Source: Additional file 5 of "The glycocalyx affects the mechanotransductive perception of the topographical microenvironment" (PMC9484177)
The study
The authors ask how the glycocalyx, the sugar coat on the cell surface, affects the way neuron-like PC12 cells sense nanoscale surface topography. They use flat or nanostructured zirconia surfaces, with the glycocalyx intact or digested by an enzyme cocktail.

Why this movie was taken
To measure actin flow in lamellipodia of live cells. Cells expressed LifeAct-mCherry (labels actin filaments) and were filmed by confocal microscopy. The movie shows the computed flow field from particle image velocimetry, not raw fluorescence: colour gives flow speed on a 0-2 µm/min scale (presumably blue slow, dark red fast), arrows presumably give local flow direction, black is outside the segmented cell. Single panel, 19 frames, 6 s apart, clock 0 to 108 s. Scale bar 5 µm. The file does not state its condition; from file order it may be nanostructured zirconia (15 nm roughness) after glycocalyx digestion, but this is unsure.

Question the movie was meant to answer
How fast and in which direction does actin move in different parts of the cell, and does this change over time?

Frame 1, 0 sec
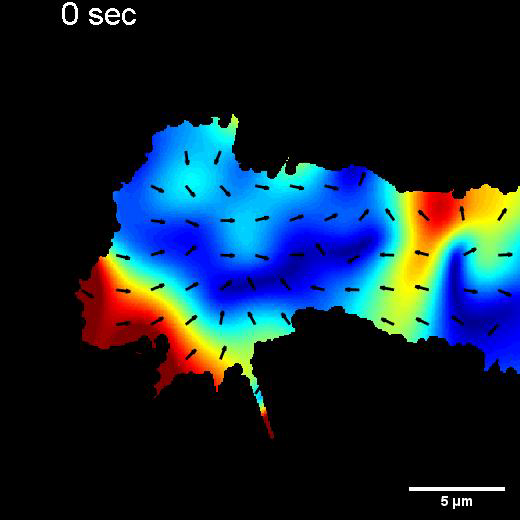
The PC12 cell is pulling actin inward from one corner of its spread end much faster than from the rest. In a lamellipodium, actin filaments polymerise against the edge membrane, and that push together with myosin II contraction drives the network rearward until it is disassembled. Integrin adhesions act as a clutch: where they grip actin, retrograde flow usually slows and traction reaches the substrate. The experiment asks whether nanotopography and the sugar coat, which affects how closely integrins approach the surface, change that grip. LifeAct reports filament motion here, not adhesion or force.

At this moment, actin in the corner bearing short spikes flows inward at or near the 2 µm/min ceiling, whereas the opposite lobe also flows inward but at only roughly 0.5-0.7 µm/min. Flow from both margins and from the neck toward the cell's other end converges on a nearly still central band, probably where the network is compressed and dismantled. The fast corner may have weakly engaged clutches, rapid polymerisation, or strong local contraction or retraction; one flow map cannot separate these. Actin in the neck also moves quickly, partly outward toward one side margin, so not all of the flow is retrograde. The thin filopodium-like process has too few pixels for reliable speeds.

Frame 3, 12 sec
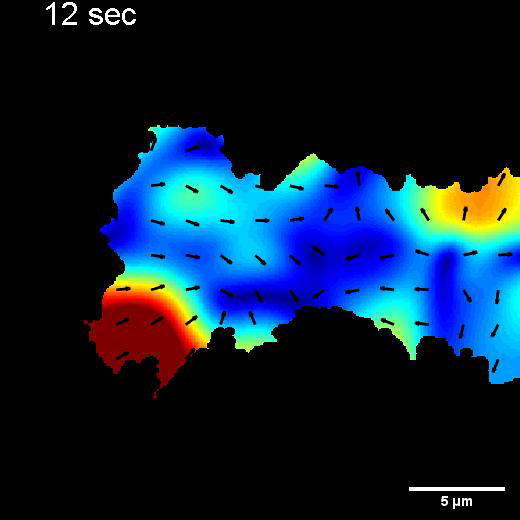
The corner's actin is still streaming inward, and more of its network now runs at or above the 2 µm/min ceiling, while the opposite lobe stays slow (locally about 0.9 µm/min at most). This persistent contrast within one cell suggests locally controlled polymerisation, contraction or clutch grip. The scale is saturated, so any further acceleration is hidden.

Actin-rich edge beside and below this corner has pulled back by 1-2 µm, and the thin process is no longer detected. Flow at 1-2 µm/min carries actin only 0.2-0.4 µm in 12 s, so transport alone cannot explain that loss; thin protrusions probably withdrew, depolymerised or left the focal plane, or LifeAct signal fell below the segmentation threshold.

In the neck, flow toward the still band slowed from roughly 1.3 to 0.6 µm/min, though outward flow at one side margin persists. Actin from the slow lobe now turns toward the shortened margin, shifting the convergence zone that way, as expected if opposing inward flow weakened.

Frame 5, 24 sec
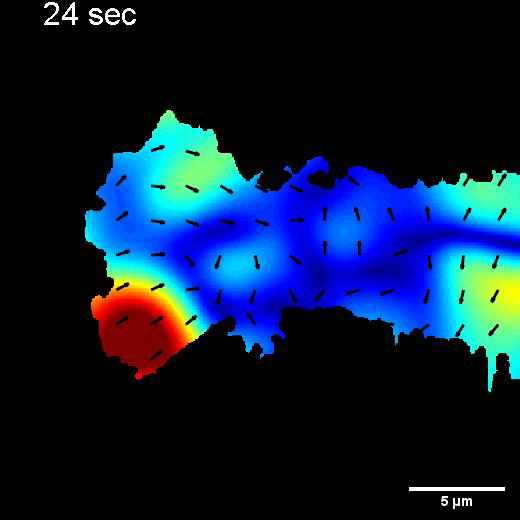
The slow lobe is now protruding, and actin at its tip has stopped flowing inward. At 18 s it moved forward into the advancing tip at about 0.7 µm/min, and by 24 s it runs mostly across the tip, while the lobe's core still flows inward, rising slightly to about 1 µm/min. The tip gained about 0.8 µm over two steps and the outward-facing flank roughly 0.7-1.7 µm, yet actin just inside that flank stayed slow at about 0.4-0.5 µm/min. Assembly there probably outpaces a weak retrograde flow. Faster polymerisation and firm clutch grip both remain possible, and brighter LifeAct crossing the segmentation threshold could mimic some of the advance.

The fast corner keeps withdrawing along one side, and its rim has dropped just below the 2 µm/min ceiling around a still saturated core. Its rapid inward flow may be easing, perhaps as local contraction wanes or adhesions re-engage.

Flow in the neck has reorganised: actin now moves apart from a nearly still midline, slowing to about 1 µm/min toward one side and rising to about 1.2 µm/min toward the other, where thin spikes have lengthened slightly. Contractile bundles along the margins could pull it sideways, but no myosin is labelled. With little of this flow still directed toward the lobes, convergence in the cell centre has weakened.

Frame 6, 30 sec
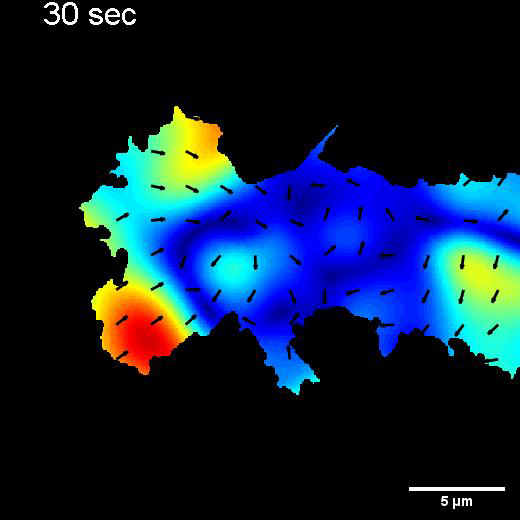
The cell's two ends are becoming more alike in actin flow. The fast corner's network has clearly slowed: none of it sits at the ceiling now, with its core near 1.8 µm/min and its rim around 1.3, and its edge has almost stopped withdrawing. This confirms the easing suspected earlier, and fits waning contraction or clutches regaining grip. Meanwhile, inward flow in the slow lobe has risen from about 1 to 1.3-1.5 µm/min near its tip, and its edge shows little consistent net advance, so retrograde flow probably now nearly balances assembly there.

Between them, a central patch of actin moves toward one side margin slightly faster, about 0.7 µm/min, leaving the still band wrapped around it. A process about 2 µm longer on that margin and a new spike opposite appeared within 6 s, too quickly for flow at these speeds to carry actin there; existing protrusions may have crossed the detection threshold. The neck's lengthened spikes did not persist, so that change was probably segmentation flicker.

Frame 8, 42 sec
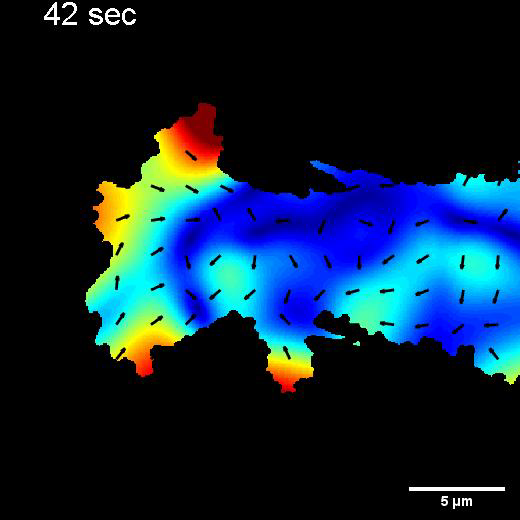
The fastest inward flow has switched sides. Actin in the formerly slow lobe passed about 1.8 µm/min by 36 s and now saturates at 2 µm/min near its tip, while the original fast corner has cooled to roughly 1.3-1.5, with only a small tip near 1.7. The growing similarity noted earlier was therefore a crossover, not a settling.

The lobe's outward-facing flank withdrew about 1.5 µm while its tip held position. Local contraction or slipping clutches now seem as likely as faster polymerisation, although flow alone (about 0.4 µm in 12 s) cannot account for that loss.

Actin in the side process sped up stepwise from about 0.5 to 1.7 µm/min inward at its nearly stationary tip, so assembly there may balance retrograde flow; narrow tips give less certain speeds.

The neck's sideways flow slowed from about 1.2 to 0.8 µm/min, while actin along the margin beside it accelerated to about 0.9 toward the spread end, strengthening convergence near the process base.

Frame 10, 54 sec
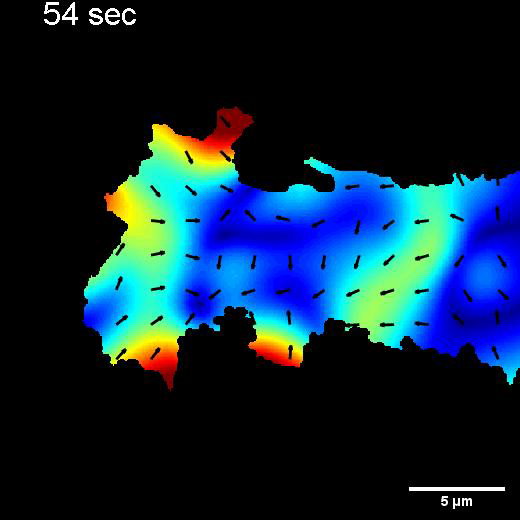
The cell's fast inward flow is no longer confined to one end. Actin in the original fast corner has sped up again over two successive steps, from about 1.7 µm/min to near the ceiling at a narrow tip, while the opposite lobe stays saturated. The crossover was therefore not a lasting exchange; each edge probably fluctuates in local assembly, contraction or clutch grip.

The lobe has narrowed, its tip shifting about 1.6 µm toward the neck. Capped speeds could hide some faster transport, but edge remodelling is likelier. The side process shortened by about 1.3 µm while its actin still flowed inward at about 1.7, so assembly no longer balances withdrawal there.

In the neck, actin now streams toward the spread end in a coherent diagonal band, its peak up from about 0.9 to 1.1 µm/min, while sideways flow beyond it faded. Central sideways flow also weakened, from about 0.8 to 0.5. Opposing streams thus converge more strongly on the slow centre, where actin is probably compressed or disassembled.

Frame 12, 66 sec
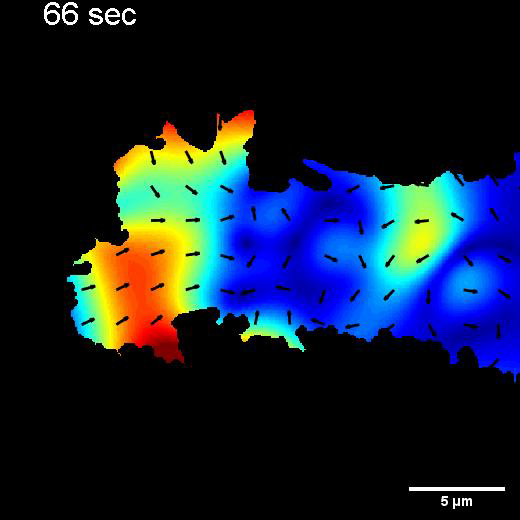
The original fast corner now drives inward flow through a broad area of its network instead of only at its tip. Interior speed rose stepwise from about 1.0 to 1.3 to 1.7 µm/min, with arrows aligned toward the slow centre. The corner's outward-facing edge also advanced about 0.8 µm or more in two steps, although its saturated tip shortened. As in the lobe earlier, assembly probably outpaces retrograde flow along that edge.

Actin at the advancing rim moves at only about 0.6 µm/min, slower than the network behind it. The network between them should therefore stretch unless filaments are added there. Contraction behind a rim still gripped by adhesions could explain this, but neither is labelled.

Meanwhile, peak flow in the opposite lobe eased from the ceiling to about 1.7 µm/min, supporting locally fluctuating control. The side process shortened further and slowed to about 1.2.

The neck's inward stream has shrunk toward one margin, peaking near 1.2, while actin along the other fell to about 0.5 or less, weakening convergence there.

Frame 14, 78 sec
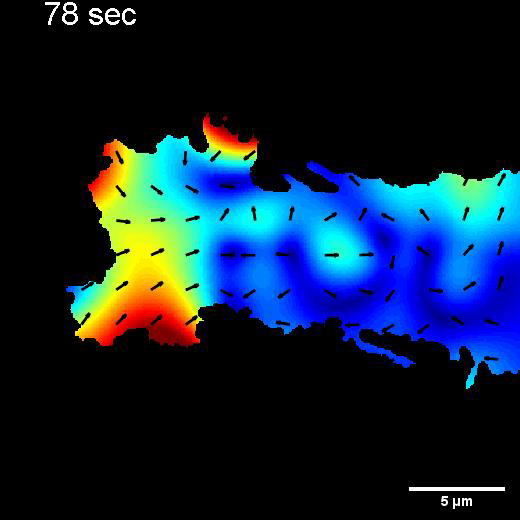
Actin in the original fast corner surged and then lost its breadth. By 72 s, flow at or near 2 µm/min had spread further into the interior, but at 78 s most of the interior had slowed to about 1.2-1.4, leaving saturated flow along one margin. This pulse-like rise and fall fits transient contraction or clutch release. The slow rim has mostly withdrawn or sped up, so the network stretching suggested at 66 s was brief.

The opposite lobe's outward flank, which withdrew earlier, advanced about 0.8 µm in each step while actin there reached roughly 1.7. At 72 s that actin ran mostly along the flank, and by 78 s it had turned partly inward. Assembly therefore had less retrograde flow to outpace than the speed alone suggests. Actin at the lobe's other tip returned to the ceiling but nearly stops about 2 µm behind it, suggesting compression or disassembly there.

The side process has merged into the margin. The neck's inward stream faded, and its actin now moves sideways at up to 1 µm/min. Central actin also parts, some moving neckward at about 0.7, so the centre is no longer a simple sink.

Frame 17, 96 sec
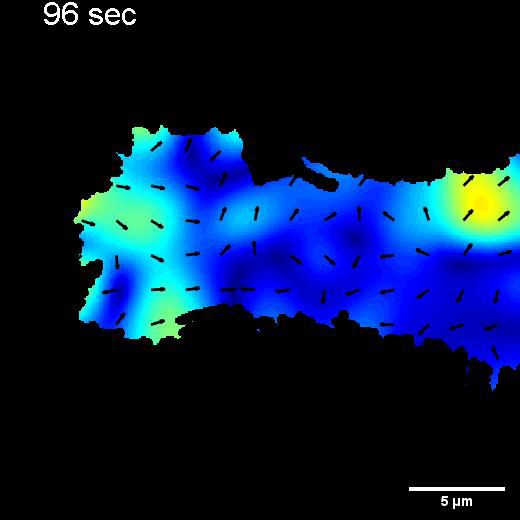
Actin flow has collapsed across the whole spread end, so this is a shared slowdown, unlike the earlier exchanges between its corners. Actin along the original fast corner's saturated margin slowed stepwise from 2 to about 1 µm/min, as did the lobe's outward flank (from roughly 1.8) and its far tip (from about 2 to 0.7). Elsewhere at the lobe's end, actin now moves outward toward the edge at about 0.6-0.7.

The edge responded differently from place to place. The concave edge between the corners filled in by 1-2 µm as flow behind it fell from about 1.2 to 0.7. This fits clutches regaining grip and converting assembly into advance; in other cells, new adhesions slow lamellipodial flow locally within seconds (PMC2535565). Yet the lobe's outward flank and the fast corner's rim withdrew by about 0.7-1.6 µm as they slowed. Weaker assembly could explain that: in growth cones, blocking actin turnover slows retrograde flow while the edge retracts (PMC3281045). Segmentation may contribute to either.

At the fast corner's rim, a nearly still patch grew until actin beyond it moved weakly outward, so retrograde flow locally stalled or reversed.

Central flow toward the neck faded from about 0.8 to 0.3 µm/min. The neck now holds the fastest stream, accelerating to about 1.3 toward one margin and away from the spread end. Most of that margin barely advances, so arriving actin is probably compressed, disassembled or carried on along the process.

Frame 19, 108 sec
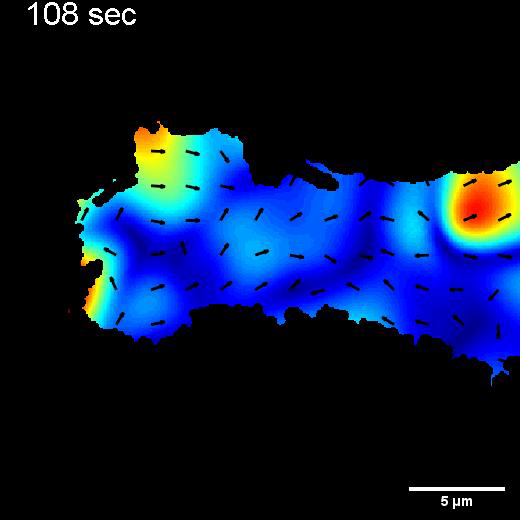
The shared slowdown did not last everywhere: the spread end has split into independently behaving regions again. Actin in the lobe turned from moving outward to moving inward across it, and sped up stepwise from about 1.0 to 1.6 µm/min at its tip and from below 0.8 to about 1.1 behind it. The lobe's outward flank withdrew by a further 1 µm or so, which fits renewed contraction or clutch slip there. The newly filled concave edge next to it held its place, with actin behind it still slow at about 0.4-0.7, so any grip regained there may have lasted. The outline registers almost no advance anywhere over these last 12 s, in this movie or the study's other three, so a missing protrusion means little here.

In the original fast corner, inward flow fell further, to about 0.5, while outward and edge-parallel flow at its rim rose from about 0.7 to a peak of 1.6. Actin may be sliding or being pulled along the edge, or pushing it forward undetected; speeds in such a thin strip are uncertain.

The neck stream reached about 1.75, still heading away from the spread end, while actin behind and beside it moves the opposite way at about 0.3-0.5. The network there must stretch, shear or gain filaments. Central actin now drifts neckward at about 0.5. Over 108 s, actin speed and direction thus fluctuate locally, with the pattern largely reshaped over some 20 s.

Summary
In lamellipodia, actin assembly at the edge and myosin contraction generally drive the network rearward, while integrin adhesions acting as clutches resist it. In this PC12 cell, LifeAct showed mostly inward flow at the spread end, but the pattern of local speeds was largely reshaped over some 20 s. At 0-24 s one corner flowed at or above 2 µm/min, while the opposite lobe moved at about 0.5-1 and actin at its advancing tip briefly moved forward. By 42 s the lobe was faster; by 54 s the lobe tip, the corner tip and a side process all flowed rapidly. The corner's flow broadened at 66-72 s, narrowed by 78 s, and the whole spread end slowed by 96 s, with actin near parts of both lobes' edges turning outward. At 108 s the lobe had recovered inward flow of about 1.6, but the corner's interior had not. Early convergence on a slow central band gave way to changing streams, and the neck finished with fast flow away from the spread end. Edges beside faster actin tended to withdraw, but only weakly and with large scatter. Assembly, contraction and clutch grip probably all vary locally, but none was measured separately.

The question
The movie answers the question partly. Actin moves inward fastest near the corner and lobe edges, often at 1-2 µm/min or above, and usually below about 0.8 in the centre. The neck ranges from nearly still to about 1.8 and repeatedly changes direction. Frames at 0, 24, 54, 78 and 108 s show these regional differences and their changes; 96 s shows the shared slowdown. The capped scale hides peak speeds. At 2 µm/min actin moves only 0.2 µm per frame, so brief changes and thin edges are uncertain without raw images. The outline hardly gains area in the last two steps of any of the study's four movies, so protrusion cannot be judged after 96 s. One cell of uncertain condition, without a matched comparison, cannot reveal an effect of topography or the glycocalyx.

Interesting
First, fast flow rises and falls locally: the corner eases by 30 s, surges at 66-72 s and fades by 96 s. This could reflect contraction pulses or clutches that load and slip. I am moderately confident in the fluctuation, but not in its cause or any periodicity. Longer movies with labelled myosin II and paxillin, plus blebbistatin, could test this.

Second, edges advance under different flows: the lobe's flank over slow actin and its tip with forward-moving actin at 18-24 s, but the fast corner's outward edge against inward flow of about 0.6-1 at 60-66 s. Assembly may outpace retrograde flow at that corner. At 96 s, slowing accompanied advance of the concave edge but withdrawal of its neighbours, so slow flow need not mean grip; elsewhere, too, flow and advance are inversely related only in some cases (PMC2535565). My confidence is low to moderate, because segmentation may shift the edge. A membrane marker, actin speckles and Arp2/3 inhibition would help.

Third, the neck stream grows from 84 to 108 s while actin behind and beside it moves the opposite way, suggesting stretch and shear between separately driven networks, perhaps marginal bundles. My confidence is low, since the pattern lies at the image border and its opposing flow is slow. Speckle tracking of raw images over a wider field, with myosin labelled, could check it.

